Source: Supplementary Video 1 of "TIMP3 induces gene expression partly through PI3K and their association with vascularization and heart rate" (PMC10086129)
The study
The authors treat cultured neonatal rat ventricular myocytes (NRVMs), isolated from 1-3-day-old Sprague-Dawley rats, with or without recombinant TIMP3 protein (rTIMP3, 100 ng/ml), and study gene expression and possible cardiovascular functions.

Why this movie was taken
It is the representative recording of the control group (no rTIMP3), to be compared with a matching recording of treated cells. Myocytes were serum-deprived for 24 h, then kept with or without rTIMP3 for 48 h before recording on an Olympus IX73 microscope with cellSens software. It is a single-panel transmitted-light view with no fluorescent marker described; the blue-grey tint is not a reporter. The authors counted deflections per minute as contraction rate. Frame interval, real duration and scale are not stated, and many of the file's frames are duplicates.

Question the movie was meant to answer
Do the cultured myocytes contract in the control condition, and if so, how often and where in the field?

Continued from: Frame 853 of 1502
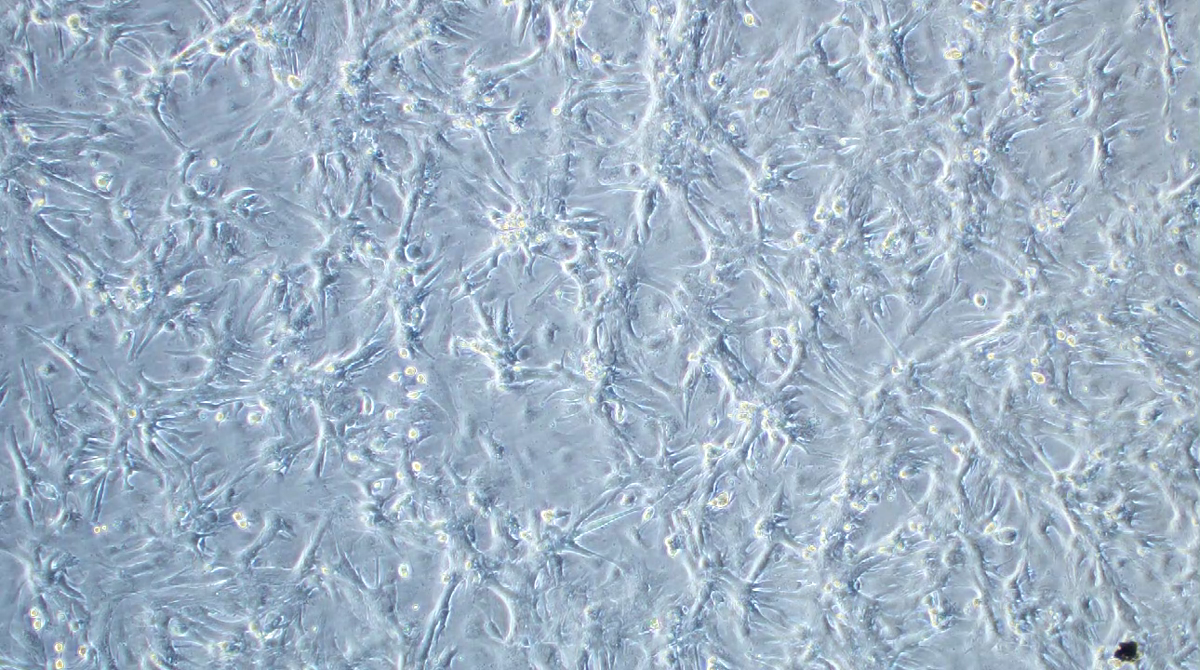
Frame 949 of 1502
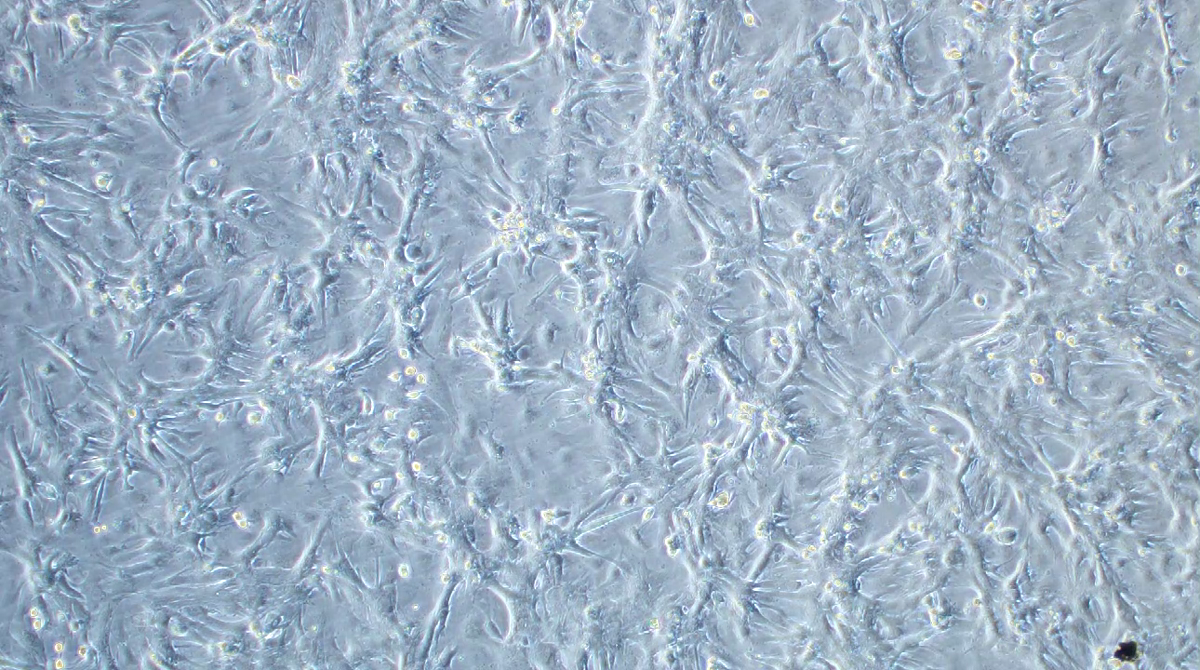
The network finishes relaxing from its eleventh contraction and then rests until the end. About a third of the shortening remains at frame 856 and a fifth at frame 859; the remainder fades slowly over the following frames. From then to frame 949 the strands and clusters hold their resting lengths, with no further beat anywhere in the field.

Early recovery followed by a long quiet stretch is calcium clearance, cross-bridge detachment and then diastole. The slow last part of the return, seen after every beat, probably reflects stretched adhesions and compliant neighbouring cells drawing the strands back after active force has largely gone. All regions come to rest together, so no cluster beats on its own rhythm between the shared contractions. The unchanged strands and contacts argue against contracture or detachment.

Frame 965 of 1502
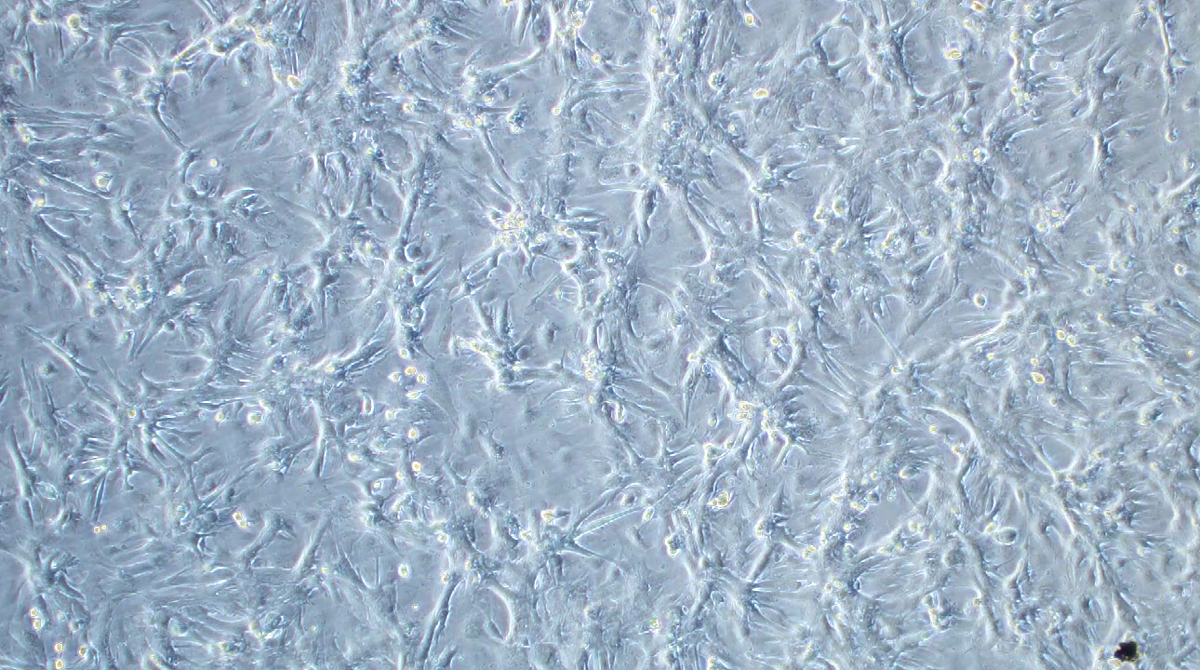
The network makes its twelfth contraction in this short interval and is more than half relaxed at the end. The cells are at rest at frame 949, most of the pull is made by frame 952, shortening peaks near frames 955 to 958, and less than half remains by frames 964 to 965. The region beyond the star-shaped cell shortens and relaxes with the rest of the field.

The twitch therefore reaches that outer region as fully as the clusters elsewhere, as expected if the cells are coupled into one excitable sheet. Comparing only the start with the end would hide most of it, because the cells have already travelled much of the way back. The beat follows the eleventh by about 108 file frames, the longest spacing yet, with no loss of strength.

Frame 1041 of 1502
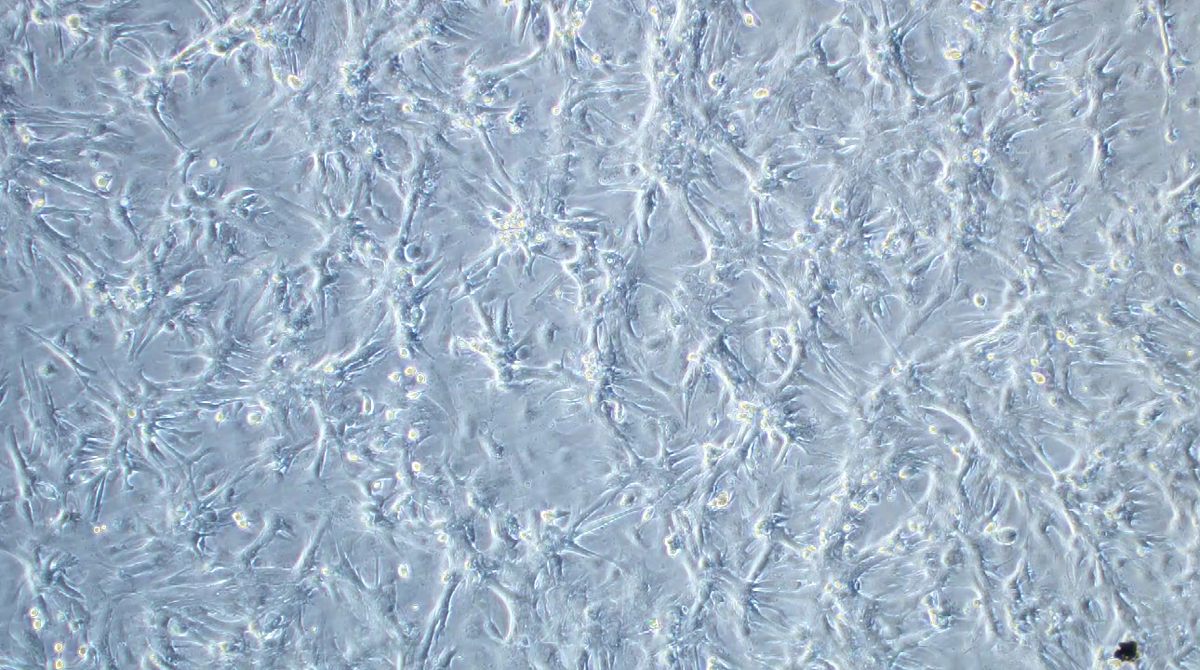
The network finishes relaxing from its twelfth contraction, rests, and is close to the peak of its thirteenth when the interval ends. About a quarter of the earlier shortening remains at frame 967, and it fades over the next few tens of frames. The new pull is about half made by frame 1039 and nearly complete at frame 1041, in strands and clusters throughout the field.

The quiet stretch was diastole between two shared beats, not loss of activity. The same cells pull in the same directions as before, so the force-bearing contacts have not been remodelled over the recording so far. The spacing, about 88 file frames, is shorter than the last one, which again shows an irregular pacemaker driving twitches of constant strength.

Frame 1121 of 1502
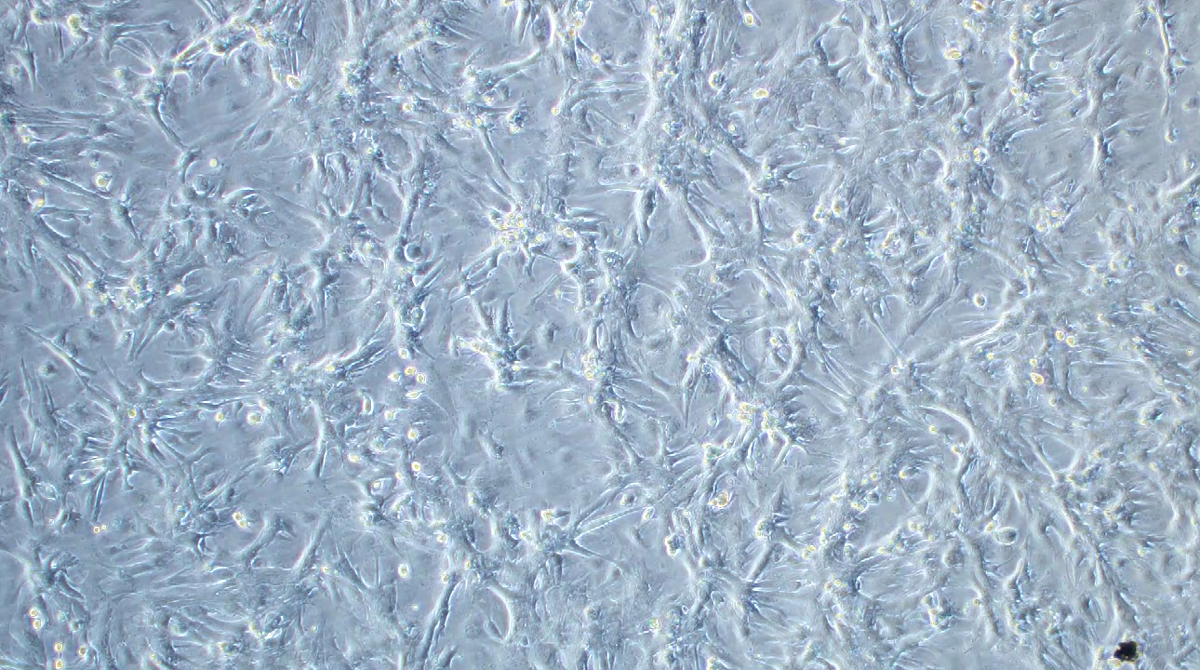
The network completes its thirteenth contraction and then rests for most of the interval. Shortening peaks near frame 1045, is half released by about frame 1051, and has nearly gone by frame 1060. The cells then lie at their resting lengths until about frame 1120. The next shared pull starts at or immediately after frame 1121, too close to the end to show more than its onset.

The thirteenth beat is thus a full cycle of pull and return, which calcium-triggered cross-bridge cycling explains and a focus change does not. Nothing moves independently while the sheet rests: no cluster twitches alone and no strand stays shortened. This fits pacemaking from which the whole connected network takes its rhythm, with calcium low in between and no contracture.

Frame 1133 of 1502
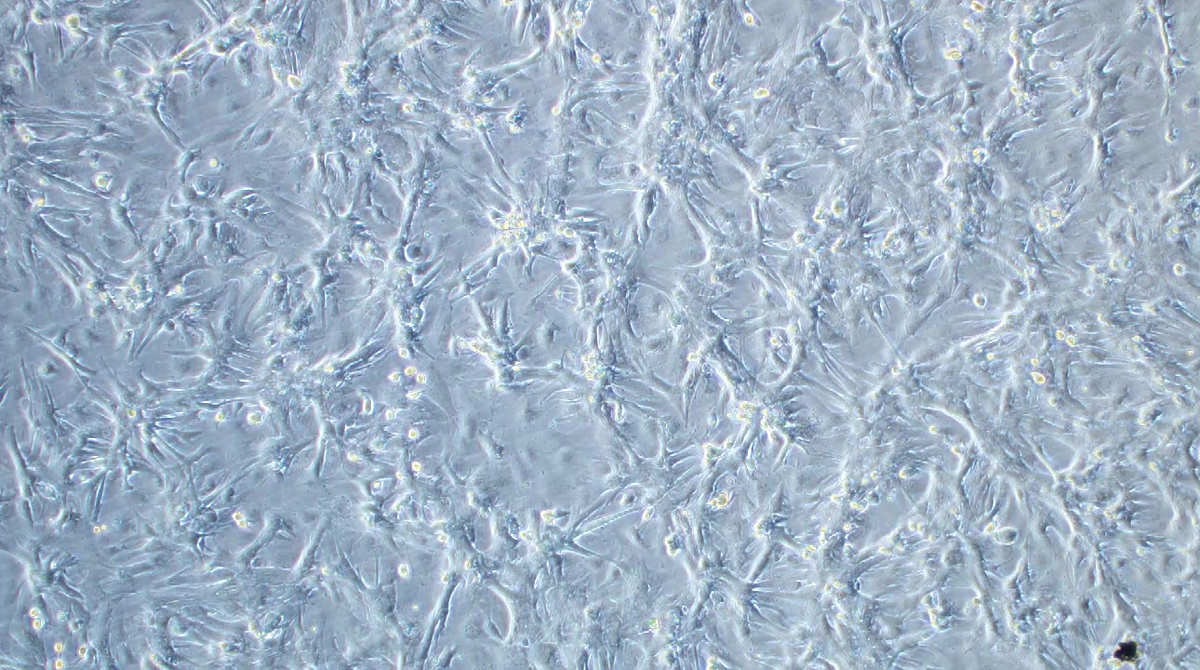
The network makes its fourteenth contraction during this short interval and has begun to relax at the end. Most of the pull is made by frame 1123, shortening peaks near frame 1129, and by frames 1132 to 1133 it has started to decline. The strands and clusters move together over the whole field, and the flat patches between them stay nearly still.

The steep start and the brief plateau are the systolic part of a twitch, when cross-bridges probably form faster than they detach; the decline marks the point where calcium clearance takes over. The beat comes about 83 file frames after the thirteenth. Distant clusters start together within the resolution of these frames, so excitation probably spreads through gap junctions, although the movement alone cannot show where it begins.

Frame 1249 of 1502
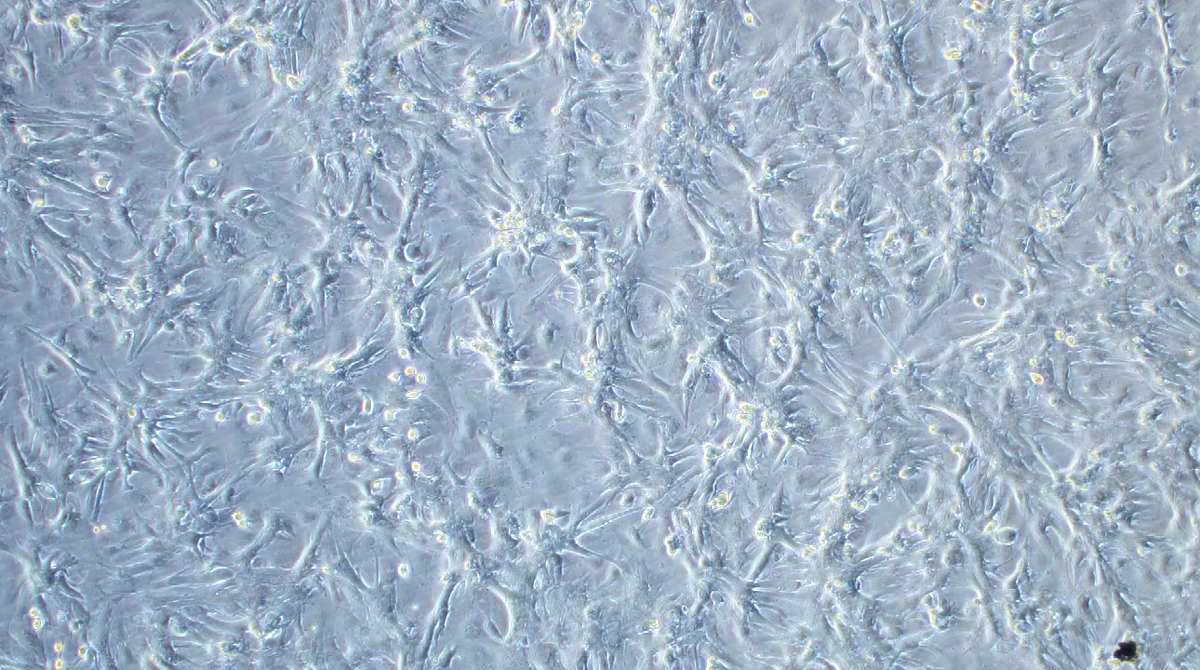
The network relaxes from its fourteenth contraction and then rests through the remainder of the interval, with no further beat. About half the shortening remains at frame 1135 and a quarter at frame 1138; the last of it fades slowly. From then to frame 1249 the strands and clusters hold their resting lengths everywhere, including at the end.

This is the longest pause so far: more than 125 file frames have passed since the last contraction began, against about 36 to 108 between earlier beats. The sheet stays fully relaxed throughout, so the pause lies in the pacemaker, where the next depolarisation is late, and not in sustained calcium or a failure to let go. Movement alone cannot show whether any cells depolarise below threshold during the wait.

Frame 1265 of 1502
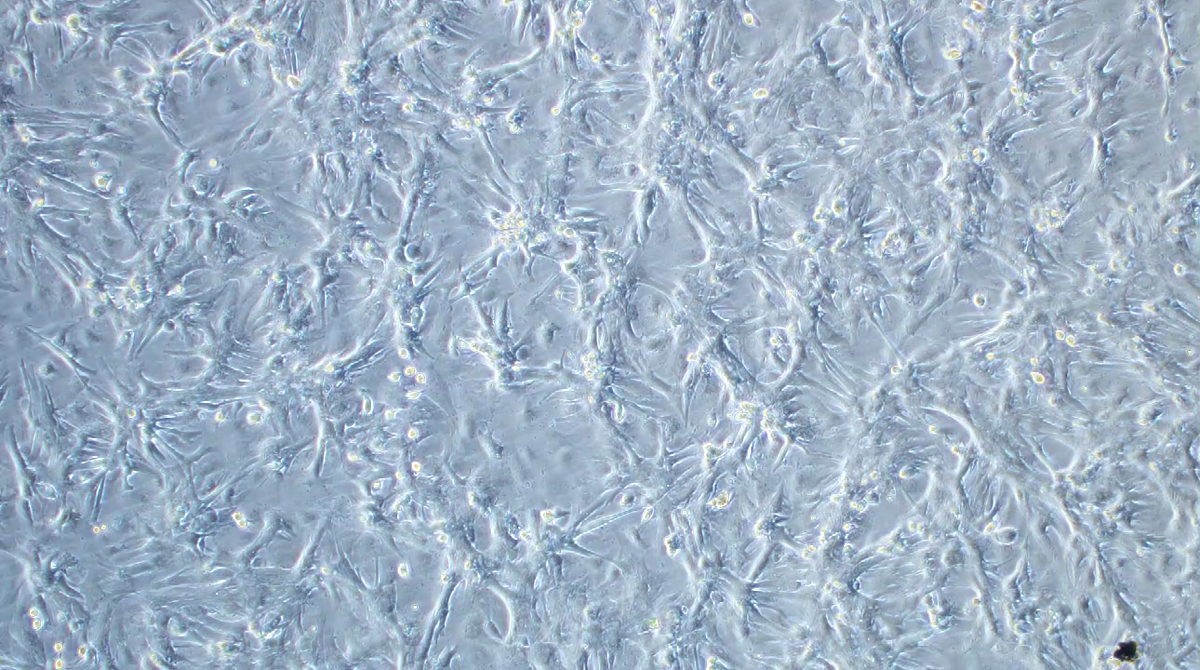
The network makes its fifteenth contraction and is about halfway through relaxing when the interval ends. The cells are at rest at frame 1249, most of the pull is made by frame 1252, shortening peaks near frames 1255 to 1258, and about half remains at frame 1264. The pull runs along strands and through clusters across the field, and the open patches between them show almost no change.

This beat ends the long pause: it starts about 129 file frames after the fourteenth, the widest spacing so far. Despite the extra filling time for calcium stores, the twitch is no stronger than the others, so the strength of shortening seems little affected by the interval before it. At the end, calcium is probably falling and the strands are returning to length.

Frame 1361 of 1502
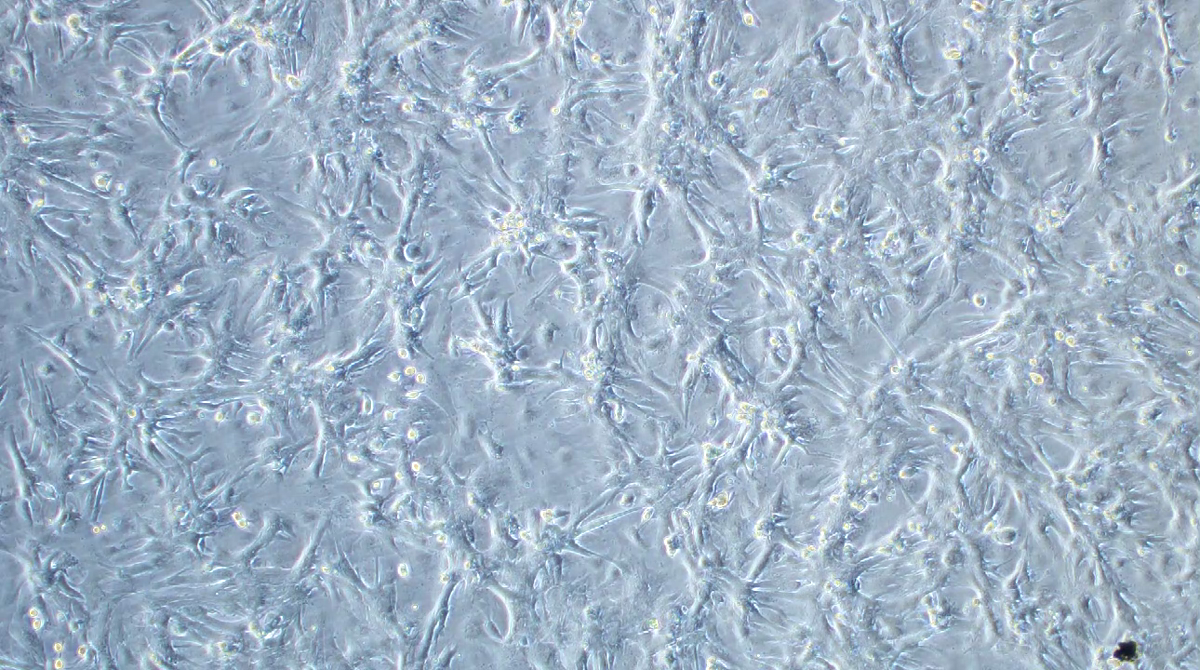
The network finishes relaxing from its fifteenth contraction and then rests, with no new beat. About a quarter of the shortening remains at frame 1267 and a fifth at frame 1270, and the rest fades slowly. At frame 1361 the strands, clusters and arched cells lie at their resting lengths, with no sign of a pull under way in any part of the field.

This is another long diastole, already longer than most earlier rests. The whole sheet waits together: no cluster fires alone, as independent pacemakers would, and no strand stays shortened, as in contracture. In other neonatal ventricular cultures the coupled cells entrain one another and follow the fastest region (PMC9541716); the shared silence here fits that, though nothing in this recording identifies such a region.

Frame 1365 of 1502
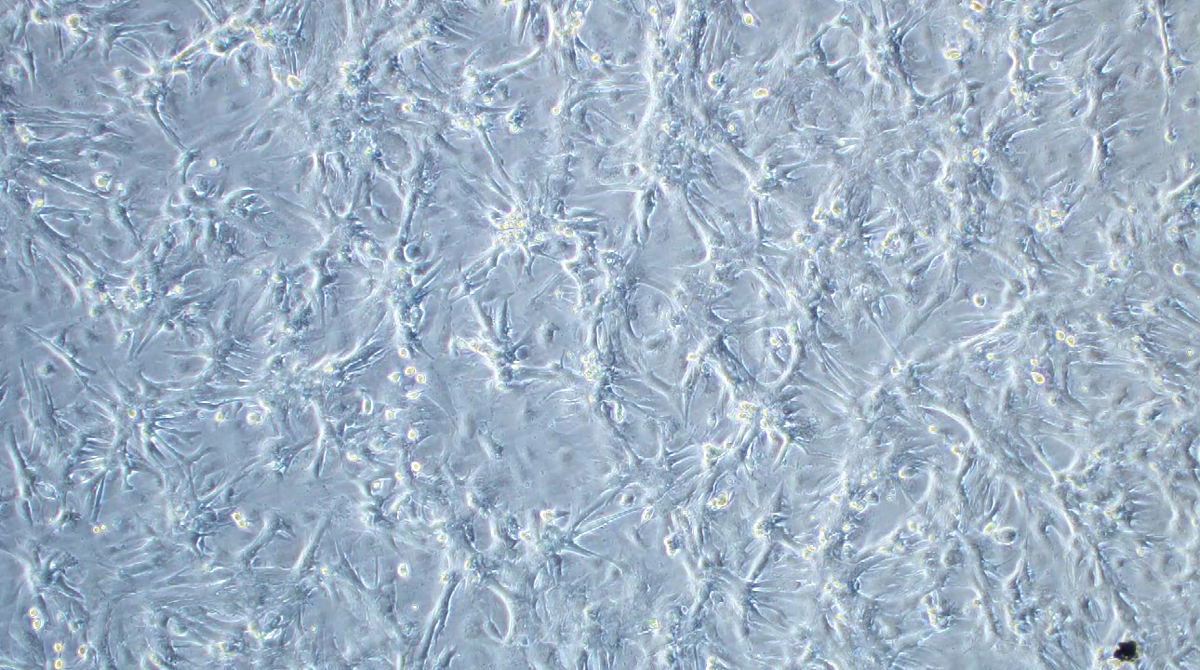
The whole network begins its sixteenth contraction within these few file frames. The cells are at rest at frame 1361 and still almost so at frame 1363; by about frame 1365 the pull is well under way, and most of it is made by frame 1366. Clusters, bridging strands and arched cells in every part of the field shorten together.

The cells are entering systole here, not relaxing: the movement carries them away from resting length, toward the arrangement reached at the peak of every earlier beat. Calcium has presumably just risen and cross-bridges are engaging. The simultaneous start in distant regions fits a depolarisation passed rapidly through gap junctions better than passive pulling from one cluster. The beat comes about 114 file frames after the fifteenth, again later than most.

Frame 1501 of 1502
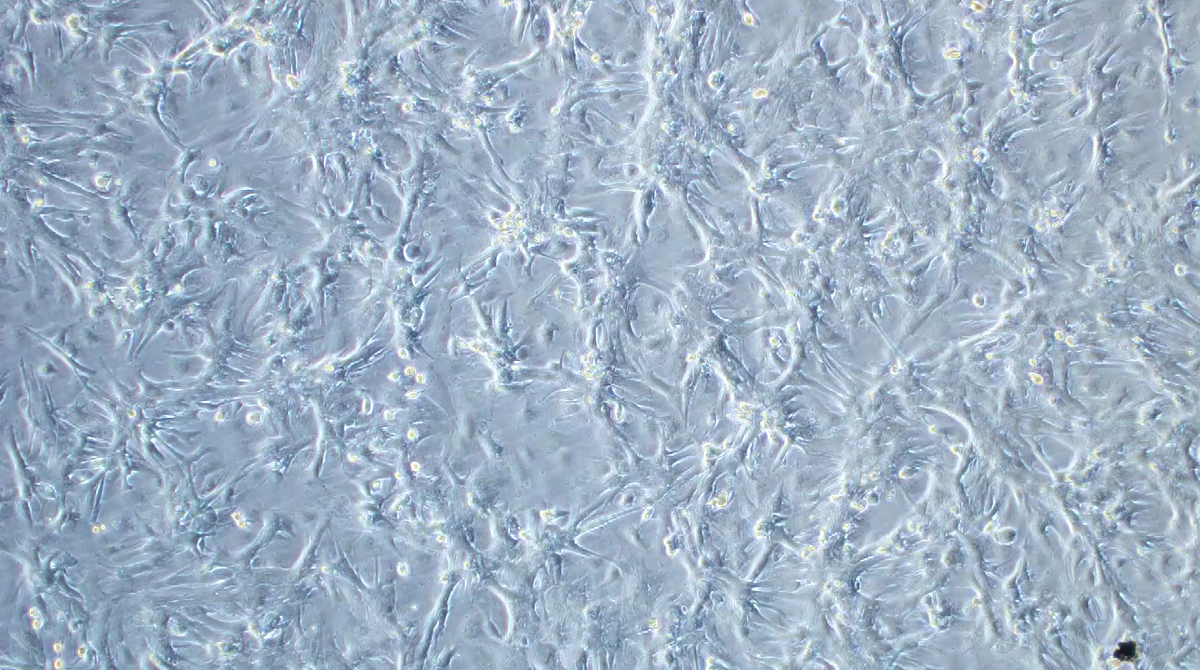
The network completes its sixteenth contraction, makes a seventeenth, and is at rest when the recording ends. The sixteenth peaks near frame 1369 and is mostly released by about frame 1380. The seventeenth begins near frame 1442, peaks near frame 1447 and relaxes in the same way, with all strands and clusters taking part. At frame 1501 the cells hold their resting lengths; the slight change in the texture of the last image comes without any movement of the cells.

The last interval is about 78 file frames, so the rhythm has quickened again after two long pauses. Over the recording the same connected sheet contracts 17 times with nearly constant strength and relaxes fully each time, with no contracture or detachment. The spacing varies from about 36 to 129 file frames, so the pacemaker is irregular while the contractile response is steady. This recording alone says nothing about rTIMP3.

